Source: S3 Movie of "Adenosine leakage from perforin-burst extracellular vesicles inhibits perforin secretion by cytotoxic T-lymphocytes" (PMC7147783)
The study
The authors collect extracellular vesicles (EVs) released by the human breast cancer cell line MDA-MB-231-luc-D3H2LN, examine how they respond to perforin, the pore-forming protein of cytotoxic T-lymphocytes, and profile the metabolites they carry.

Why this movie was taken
To view individual EVs by high-speed atomic force microscopy (AFM). These EVs come from cells treated with IFN-γ (50 ng/mL, 48 h); other movies show EVs from vehicle-treated cells. EVs lie on mica in PBS at room temperature; in the protocol CaCl2 and then perforin are injected into the liquid cell during imaging. The caption says the movie starts "at 25 sec, before perforin was added"; the exact frame of addition is unclear. There is no fluorescent marker: the colour scale is read here as AFM height, brighter meaning taller. Single panel, 500 × 500 nm, 200 × 200 pixels (2.5 nm per pixel). Images were taken at 1 frame per second and play at 10 frames per second; 481 frames, about 8 min. No clock or scale bar is visible in the two frames seen.

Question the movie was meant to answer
Does the appearance of individual EVs change over the recording, which ones, when and how?

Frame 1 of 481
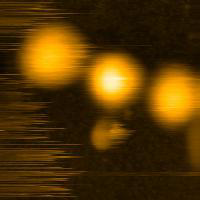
Extracellular vesicles are membrane sacs released by cells, here by breast cancer cells: a lipid bilayer studded with proteins encloses a small volume of cytosol-derived cargo, including metabolites. Each vesicle stays domed only while its bilayer is sealed and its contents resist flattening against the mica. Perforin tests that seal. From other work, its monomers bind membrane lipids in a calcium-dependent way [PMC8704153], insert and assemble into pores roughly 10–20 nm wide, which is why CaCl2 is supplied too. A perforated vesicle might leak, sag or break up; a resistant one should keep its height. IFN-γ treatment of the parent cells may have altered the vesicles' membrane or cargo, but this movie alone cannot show that.

At this point, before perforin by the caption, three large vesicles sit as smooth, separate domes, roughly 120–170 nm across including tip broadening, consistent with intact, filled sacs. The middle one stands tallest, so it is either fuller, stiffer or less flattened by adhesion. Part of a fourth body shows at the field edge beside the outermost vesicle. Below the middle vesicle lies a low two-part particle, each part about 50 nm wide, perhaps small vesicles, a collapsed one or protein aggregate; its ragged half seems loosely held. Streaks along the side of the upper vesicle suggest unstable tip contact or mobile material, so that vesicle's edge is less reliable.

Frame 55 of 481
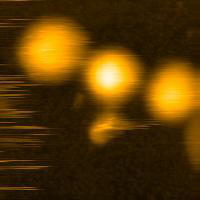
The three large vesicles keep their seals well enough to stay domed: over 54 s none sags, splits or spreads, and the middle one stays tallest, with fluctuations no larger than baseline flicker. Their slight shared shift is drift.

The low particle is the part that rearranges. Within the first 10 s its two halves merge into one ridged body, and a faint bridge joins it to the middle vesicle and persists. By about 20 s a thin, streaky extension points from it toward the outer vesicle on that side. This suits soft, weakly anchored material, such as a collapsed vesicle or lipid–protein aggregate, being rearranged or tugged by the scanning tip. The bridge could be a membrane tether or mobile material, but fusion is not shown. If the caption means 25 s before perforin, the change began too early to be perforin's doing.

A faint speck recurs at different sites near the middle vesicle, probably a small, loosely bound particle; whether it is the same one throughout is uncertain.

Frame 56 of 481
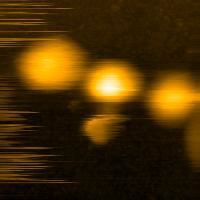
The three large vesicles probably did not change shape in this second, although each now looks squashed along one axis. All three shorten at once in that direction while keeping their widths, summits and order of height, and the particles lower in the scan hardly move. A vesicle losing its contents should sag in height or spread, and separate vesicles would be unlikely to do so in the same second. The simpler reading is a brief jolt or fast drift while the tip was scanning line by line, which also explains the middle vesicle's abruptly cut edge. Injecting liquid could cause such a jolt, but these frames cannot show whether CaCl2, perforin or anything else was added.

The low particle looks broader on one side, and its extension toward the outer vesicle is shorter and fainter. That fits soft, loosely held material, but the same distortion makes a real rearrangement uncertain. Its faint bridge to the middle vesicle is still visible.

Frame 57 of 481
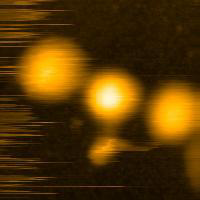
The three large vesicles are still sealed, filled domes: one second after looking squashed, all three are rounded again, with the middle one still tallest. This supports the earlier reading that the squashing was scan distortion. Leaking vesicles would not be expected to refill together within a second. Elastic recoil after a real squeeze is possible but less likely, because the displacement from the last frame grows steadily down the scan, from the upper vesicle to the low particle. The outermost vesicle's slight elongation may be leftover drift.

The low particle is again a narrow ridged body, still bridged to the middle vesicle, and its thin extension again reaches toward the outer vesicle. Its broad shape a second ago was therefore probably mostly distortion too, perhaps with some real flexing of soft material. The faint speck beside the middle vesicle shifts with its neighbours, so it is probably the same particle, resting on the mica for now. Nothing here indicates perforin damage.

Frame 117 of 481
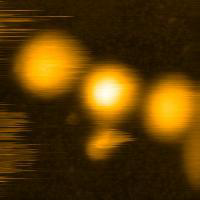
The three large vesicles keep their domed shapes for another minute, so their bilayers are probably still sealed enough to hold their contents. None sags or spreads, and the middle one stays tallest. Its summit looks slightly broader and taller, but the outermost vesicle brightens a little too, so swelling is not established. If the caption means perforin arrived about 25 s into the movie, these vesicles have gone some 90 s without visible collapse; small pores or leakage without a shape change could still be missed.

The low particle keeps its faint bridge to the middle vesicle and, for about 50 s, its thin extension toward the outer vesicle. By the end the extension is a short, thicker wedge against the particle. This probably reflects soft membrane or aggregate recoiling or being pushed back by the tip, and may be temporary. The faint speck holds nearly the same place relative to its neighbours, so it is better anchored than I first suggested.

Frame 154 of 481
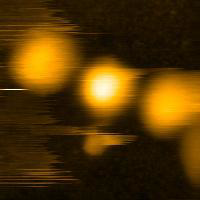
Low, mobile material appears over the mica around vesicles that still hold their domes, but its onset is too sudden to read simply as spreading. About 10 s into this interval, within a second or two, the height of the bare mica reads lower across much of the field, the sparse streaks beside the upper vesicle turn into a broad ragged layer, the middle vesicle gains a low, pointed shoulder toward its outer neighbour, and the outermost vesicle's flank smears the same way. Changes that strike every object at once suggest an altered tip or tip contact, perhaps a tip that picked up material, or disturbance from added liquid. Weakly bound membrane, protein or perforin arriving then is possible, but the movie does not identify it.

The layer then fluctuates back and forth, reaching from the upper vesicle to near the low particle, with an edge that jumps between scan lines. The middle vesicle's shoulder persists but looks streakier by the end; its summit does not sag, so rupture is unlikely.

The low particle's extension returned within 6 s, so its retraction was temporary. At the end the particle looks lower and its bridge is interrupted, though streaks cross there. The faint speck vanishes and similar specks appear elsewhere, so my "better anchored" reading was wrong.

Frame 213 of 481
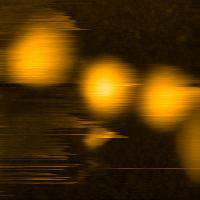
The middle vesicle shifts on the mica and then loses height, the first changes confined to one dome. During the first 30 s or so it creeps about 20–25 nm away from the upper vesicle, toward the outermost vesicle and the low particle, while the spacing between those two large neighbours stays the same; drift would have carried all three together. Its grip on the mica has probably loosened or been remade. Its summit stays at full height until that shift is nearly over, then lowers over the last 25 s or so until its lead over its neighbours has roughly halved. The neighbours do not dim with it, which argues against a global height-scale shift, and its footprint barely changes, so it is not collapsing. Slow loss of contents through a perforin pore would fit, but so would softening, a tighter grip on the mica or compression by the tip: in other work, vesicles that flatten against a surface lose volume at nearly constant membrane area [PMC7396484], without needing a pore. No pore is resolved. The vesicle's pointed shoulder also fades to streaks, suggesting loosely attached or tip-drawn material.

The low particle's bridge had returned within 10 s, so its interruption was temporary, but it weakens again late as the particle looks smaller. The mobile layer thins around the upper vesicle, then returns, and faint patches appear beyond the low particle. The upper vesicle's clipped edge lies on a scan-line disturbance crossing the field, so it is not evidence of damage.

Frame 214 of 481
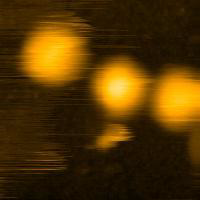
The middle vesicle keeps the lowered height it reached over the previous 25 s. Its summit reads marginally taller than a second ago, but by no more than its frame-to-frame scatter and far below its earlier height, so the loss has not reversed. The upper vesicle's summit rises a little in the same image, as variable tip tracking would produce. All three large vesicles still look like sealed domes, so whatever lowered the middle one has not torn it.

The vesicles and the low particle move together by roughly 30 nm, which is drift of the whole sample rather than vesicles migrating. The upper vesicle's clipped edge is rounded again, confirming that it was not damaged. The low particle regains its two-part ridge but has no clear bridge to the middle vesicle.

The mobile layer lies farther from the low particle and the patches beyond it are fainter, as expected of weakly bound material or unstable tip contact. Nothing here identifies perforin or a pore.

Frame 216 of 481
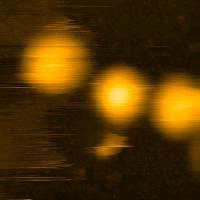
The three large vesicles still hold their domes, so their membranes show no visible failure over these two seconds. The middle vesicle is still the tallest, but its summit stays at the reduced level rather than climbing back, so its recent loss of height looks lasting and not a passing dip. The upper vesicle's summit dips for a second and recovers, more like variable tip tracking than a sac emptying and refilling. A leak too small to change the shape cannot be excluded.

All three vesicles and the low particle move together by about 20 nm, almost entirely in the last second. This is again sample drift, not vesicle migration.

The middle vesicle's streaky shoulder briefly reaches toward its outer neighbour, then shrinks, so it is probably loosely attached material or unstable tip contact rather than a stable membrane link. The low particle remains separate from the middle vesicle, its frayed edge flickering as soft material would under the tip. The mobile layer's edge also fluctuates without a sustained advance.

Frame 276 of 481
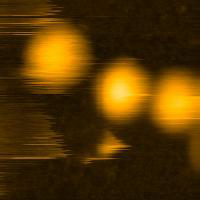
The middle vesicle settles at its reduced height for another minute. It is still the tallest, yet its summit never returns to the level it held before the drop; it only creeps lower, slightly if at all. One step down followed by a plateau suggests that the dome reached a new balance, with its bilayer still closed enough to hold a shape, rather than draining freely. Partial loss of volume, softening or tighter adhesion would each fit. Its neighbours keep their domes.

The upper vesicle shifts most, and the displacement shrinks to almost nothing at the low particle, so the vesicles' slight lengthening is probably scan distortion rather than swelling.

The upper vesicle's lower margin becomes frayed over the last 20 s while its summit holds. Mobile material catching at its rim, or unstable tip contact, is likelier than rupture, though local loosening of membrane cannot be excluded. Streaks between it and the middle vesicle come and go, so they do not show a stable tether.

The low particle keeps reshaping: one lobe stretches out by about 40 s, pulls back, then by the end is reduced to a thin streak beside a compact wedge. The tip may be dragging this soft, weakly anchored material. The mobile layer fluctuates without advancing further, and its identity remains unknown.

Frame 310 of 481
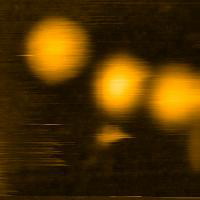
The upper vesicle's membrane appears intact: its frayed lower margin stays ragged for about 20 s, then gives way to a smooth, round outline between roughly 23 and 28 s, with no lasting loss of footprint. The mobile layer beside that vesicle thins over the same few seconds, and fewer streaks cross the vesicles. This supports my earlier preference for loose material or unstable tip contact over local membrane loosening, although the frames cannot separate those two. The upper summit ends slightly dimmer, within earlier flicker, and the middle vesicle is still tallest, so no dome is visibly emptying.

The middle vesicle's streaks toward its outer neighbour are replaced late by a smoother, low shoulder, similar to the one seen before. Loosely attached material or soft membrane that has settled against its flank could explain this; it is probably not a fusion neck, since a gap remains. The low particle re-extends its lobe by about 28 s, then compacts again, so the lobe was not permanently lost. Nothing here points to perforin pores.

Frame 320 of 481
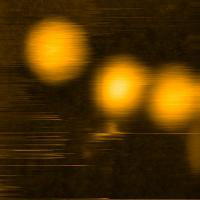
The low particle is now too loosely held to keep one shape for more than a second or two. It becomes a slender curved ridge within 2 s, broadens again by 5 s, then breaks into streaks, ending as a small stub crossed by bright scan lines. Such line-to-line jumps mean material is moving, or the tip is dragging it, faster than one image. Soft membrane or aggregate detaching from the mica would fit, though earlier reductions reversed, so permanent loss is not shown. The body at the field edge, below the outermost vesicle, stays smooth throughout; only its rim is in view, so it is probably the flank of a fourth vesicle rather than a low particle.

The three large vesicles keep their domes and order of height, with no sign of perforation. The middle vesicle's shoulder largely fades, so the material I suggested had settled there was probably still mobile. The ragged layer surges toward the low particle at about 5 s, then breaks back into streaks without a lasting advance.

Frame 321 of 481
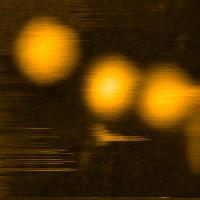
The three large vesicles remain sealed-looking domes, carried together by about 25 nm rather than migrating or deforming separately. Their order of height and spacing are preserved, and the middle summit's slight dimming is within earlier flicker, so there is no sign of emptying.

The smooth body at the field edge hardly moves, although the large vesicles above it do. The simplest reading is that the sample slipped sideways partway through this image, after the lower part had been scanned and before the large vesicles were; independent movement on the mica is less likely. If so, the body at the edge has been displaced too, but this image does not yet show it.

The low particle is again a compact body, with a thin streak reaching toward the outer vesicle. Because the streak spans only a few scan lines, it suggests soft material briefly dragged by the tip rather than a stable membrane tether; some of its changed shape may also come from the slip. Perforin action is not evident.

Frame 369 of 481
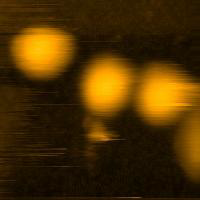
The middle vesicle starts losing height again while its base holds. Its summit stays near its plateau for about 20–25 s, then falls steadily over the second half of the interval, until its remaining lead over its neighbours has almost gone. The neighbours do not dim with it, so the height scale has not shifted. The upper vesicle's edge looks abruptly flattened in the last image, so a scan disturbance may exaggerate the final step, but the fall began well before it. A leak, softening or compression by the tip could each produce this second decline; no pore is resolved.

The smooth body at the field edge is probably a fourth large vesicle, because it shows a tall, sloping flank as more of it comes into view. It seems to slide inward by about 25 nm within a second, just after the other vesicles did the same, so this is the same sideways slip of the sample recorded one image later, not migration.

The low particle repeatedly narrows to streaks and recovers a broad wedge, so its soft material is reshaped rather than lost.

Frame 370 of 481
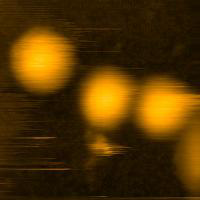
The middle vesicle neither recovers nor sags further in this second: the small rise of its summit is within its image-to-image scatter, and it remains well below its height of 25 s ago. The slow loss of height therefore stands, although a second is too short to show its continuation. The upper vesicle's flattened edge is round again, so that was scan distortion and not membrane damage.

The three domes, the partly visible fourth vesicle and the low particle are carried together by roughly 30 nm with their spacing kept, which is sample drift rather than migration.

The outermost vesicle keeps a streaky ledge on its flank facing the field edge, present in both images. Loosely attached material or soft membrane pulled by the tip could produce it, but so could unstable contact on a steep side; its summit holds, so rupture is unlikely. The low particle stays a compact wedge with streaks trailing on the same side, still reshaped rather than lost.

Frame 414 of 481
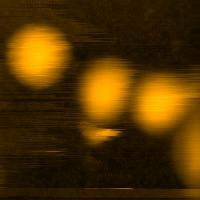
The middle vesicle continues to lose height, slowly and without visible rupture. Its summit is barely the tallest at the start, is level with its neighbours' after about 12–15 s, and by about 25–30 s is lower than both, which hold their own height. The once tallest dome is thus now the lowest of the three. Its base keeps its size, so it is not yet spreading. Gradual leakage, membrane softening or stronger adhesion could do this, and repeated tip compression could add to any of them; the decline is real, but it does not identify a perforin pore.

The low particle recovers from a ragged stub to a broad wedge within 7 s, then keeps that bulk while its extension repeatedly lengthens and shortens. Soft material anchored at one end and dragged at the other would fit. Faint low material also lies between it and the middle vesicle, but fusion is not shown.

The outermost vesicle's streaky ledge persists in varying form, favouring attached material or repeated poor tip tracking on its steep flank over a brief disturbance.

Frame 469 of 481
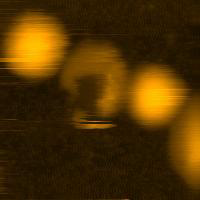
The middle vesicle collapses and then tears open, the first clear rupture of a vesicle in this movie. It stays domed, declining only slightly, for about 35 s. Between roughly 36 and 43 s it sags quickly, losing about a third of its height, and its base widens slightly. It then rests for some 8 s as a low, broad mound that is still closed. At about 52–53 s its margin facing the low particle gives way, and by 55 s a low horseshoe surrounds a gap roughly 50 by 80 nm, whose smooth floor lies a few nanometres above the mica. Sag, pause, then tear suggests that the sac lost much of its contents before its membrane opened visibly. The earlier slow lowering was probably the prelude.

Perforin leakage could start this, but the gap far exceeds a single pore, so it is a rupture or a larger membrane loss. Tip damage or adhesion to mica could also contribute. The neighbouring domes keep their height, so susceptibility differs between vesicles, or failure is stochastic.

The low particle bulks up against the sagging vesicle's base at 46 s, then shrinks to a streaky sliver; whether membrane passed between them is unclear.

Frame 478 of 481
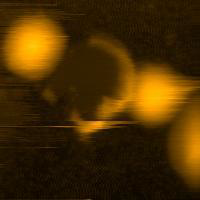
The middle vesicle is completing its rupture and probably spreading into a flat membrane patch. Within 2 s the wall facing the upper vesicle has largely gone, leaving a small fragment. Over the next 5–7 s the opening widens more slowly to roughly 130–170 nm, bounded by a thinning crescent beside the outermost vesicle. The floor is smoother than the grainy mica and stands about 3–4 nm above it, close to one bilayer, so adhering membrane is more likely than bare substrate. Part of it may be the vesicle's own base, uncovered as the upper membrane pulled back. But the remains now reach about 220 nm across, against about 150 nm for the closed mound, so membrane has also moved outward. In other work, lipid vesicles that rupture on hydrophilic surfaces leave flat bilayer patches, with surface attraction raising the membrane tension until they tear [PMC9097520].

The crescent may be folded or still-unspread membrane pushed outward. Its lower arm swings until it meets the outermost vesicle's base, but fusion is not shown. The low particle regains a wedge, so it was not lost. The intact neighbours keep their domes, so failure remains vesicle-specific; perforin could have triggered it, but no pores are resolved.

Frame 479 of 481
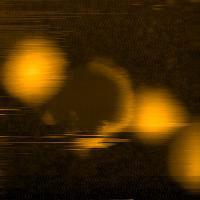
The ruptured vesicle's remains stay in place on the mica, with no clear further spreading in this second. Its crescent, the small fragment opposite and the smooth, slightly raised floor all persist, which fits an adhering membrane patch better than debris being swept away. A fainter speck on the floor also keeps its place relative to the fragment, so it may be a scrap of membrane or protein left on the patch.

The opening looks shorter along one axis, but this is probably not membrane closing. Everything moves the same way, by about 60 nm at the upper vesicle and only about 40 nm at the low particle, so drift during the scan squeezes the image.

The crescent still abuts the outermost vesicle, whose dome holds; contact is evident, fusion is not. The upper and partly visible fourth vesicles also stay domed, so the rupture has not spread to its neighbours. The low particle's flattened, streaky form is probably soft material under the tip plus this distortion.

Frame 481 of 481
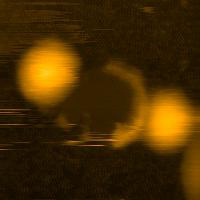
The ruptured vesicle's membrane patch stays put as the movie ends. The crescent, the opposite fragment and the floor speck keep their arrangement, drifting together by about 35 nm. One second in, the crescent kinks and the upper vesicle looks stepped, but both are smooth again a second later, so this was a scan break, not membrane bending. The opening's recovery in length likewise supports distortion over closing.

The low particle has almost vanished into streaks. Its soft material may be dragged by the tip, lost, or joining the slightly bulkier lower arm of the crescent; because earlier losses reversed, the outcome is open.

The upper and outermost vesicles remain domed, and the fourth only drifts partly out of view. Over the recording, then, one large vesicle clearly fails: it loses height in slow stages from about 185 s, sags quickly from about 450 s, is torn by about 466 s and has flattened by the end. If perforin arrived near 25 s, that delay could reflect slow pore assembly or rare susceptibility, but accumulated tip stress remains possible. This movie alone cannot assign the cause to perforin or IFN-γ.

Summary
Extracellular vesicles are membrane sacs that stay domed on mica only while their bilayer is sealed and their contents resist flattening. Perforin, known from other work to bind membranes in a calcium-dependent way and insert pores [PMC8704153], challenges that seal. For about 450 s the large vesicles stayed domed, while a low, soft particle below the middle vesicle repeatedly reshaped and loose material flickered over the mica. The middle vesicle, the tallest at first, failed in stages. Between about 155 and 185 s it shifted some 20–25 nm relative to both neighbours. From about 185 to 213 s it lost roughly half of its height lead over them, then held a plateau until about 345 s. It declined again, was level with them by about 385 s and lower than both by about 400 s. Between 450 and 457 s it sagged quickly, rested as a closed mound for some 8 s, and tore open at about 466 s on the side facing the low particle. Its remains spread, probably as a flat membrane patch bordered by a crescent, until 480 s. The neighbours stayed domed.

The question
Yes, the appearance of one individual vesicle clearly changes: the middle one shifts, lowers in steps, sags, tears and flattens. Frames 186–213 and 345–400 show the slow lowering, 450–457 the fast sag, 466–469 the tear, and 471–481 the patch and crescent. The upper and outermost vesicles show no lasting change of form, nor does the visible part of a fourth, whose apparent movements match shared drift. The low particle changes throughout, but it may not be a vesicle.

The movie answers which, when and how clearly, but not why. The time of perforin addition is uncertain, no pores are resolved, and tip stress could contribute. The study's other movies help. In the CaCl2 movie of vehicle vesicles (S1), where no perforin addition is reported, the tallest dome also sinks to its neighbours' level over about 200 s and none bursts in some 5 min, so slow lowering is not evidence of perforin. In the vehicle movie with perforin (S2), two vesicles tear open within seconds without a clear height loss beforehand, about 470 and 620 s after addition, leaving smooth floors and thick remnants like those here. Rupture is therefore not peculiar to IFN-γ vesicles, and slow sinking is not a necessary prelude. The CaCl2 movie is shorter than the delay before rupture here, so it cannot exclude rupture without perforin.

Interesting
1. The middle vesicle creeps 20–25 nm away from the upper vesicle, toward the outermost one and the low particle, just before its first loss of height, while its neighbours keep their spacing. Its grip on the mica may have been remade, flattening it: in other work, spreading vesicles lose volume at nearly constant membrane area [PMC7396484]. Moderate confidence in the shift, low in the link. Tracking position, height and stiffness of many vesicles, with and without perforin and at different tip forces, would test it.

2. The rupture opens toward the low particle, where a faint bridge had come and gone since the first 10 s. Contact or tip-dragged material might have weakened the membrane there. Low confidence: one event. Comparing isolated and particle-contacting vesicles would test it.

3. The vesicle pauses as a closed mound for about 8 s between sagging and tearing, then leaves a smooth floor about 3–4 nm high, if the study's 3D height scale applies, with a thick crescent against the outermost vesicle. Loss of contents and membrane rupture may thus be separate steps. The floor is probably a single bilayer, part newly spread and part the original base; the crescent may be folded membrane whose spread the neighbour blocks. Moderate confidence for the pause and floor, low for the crescent. A cargo dye with a membrane dye, and calibrated height profiles, would help.

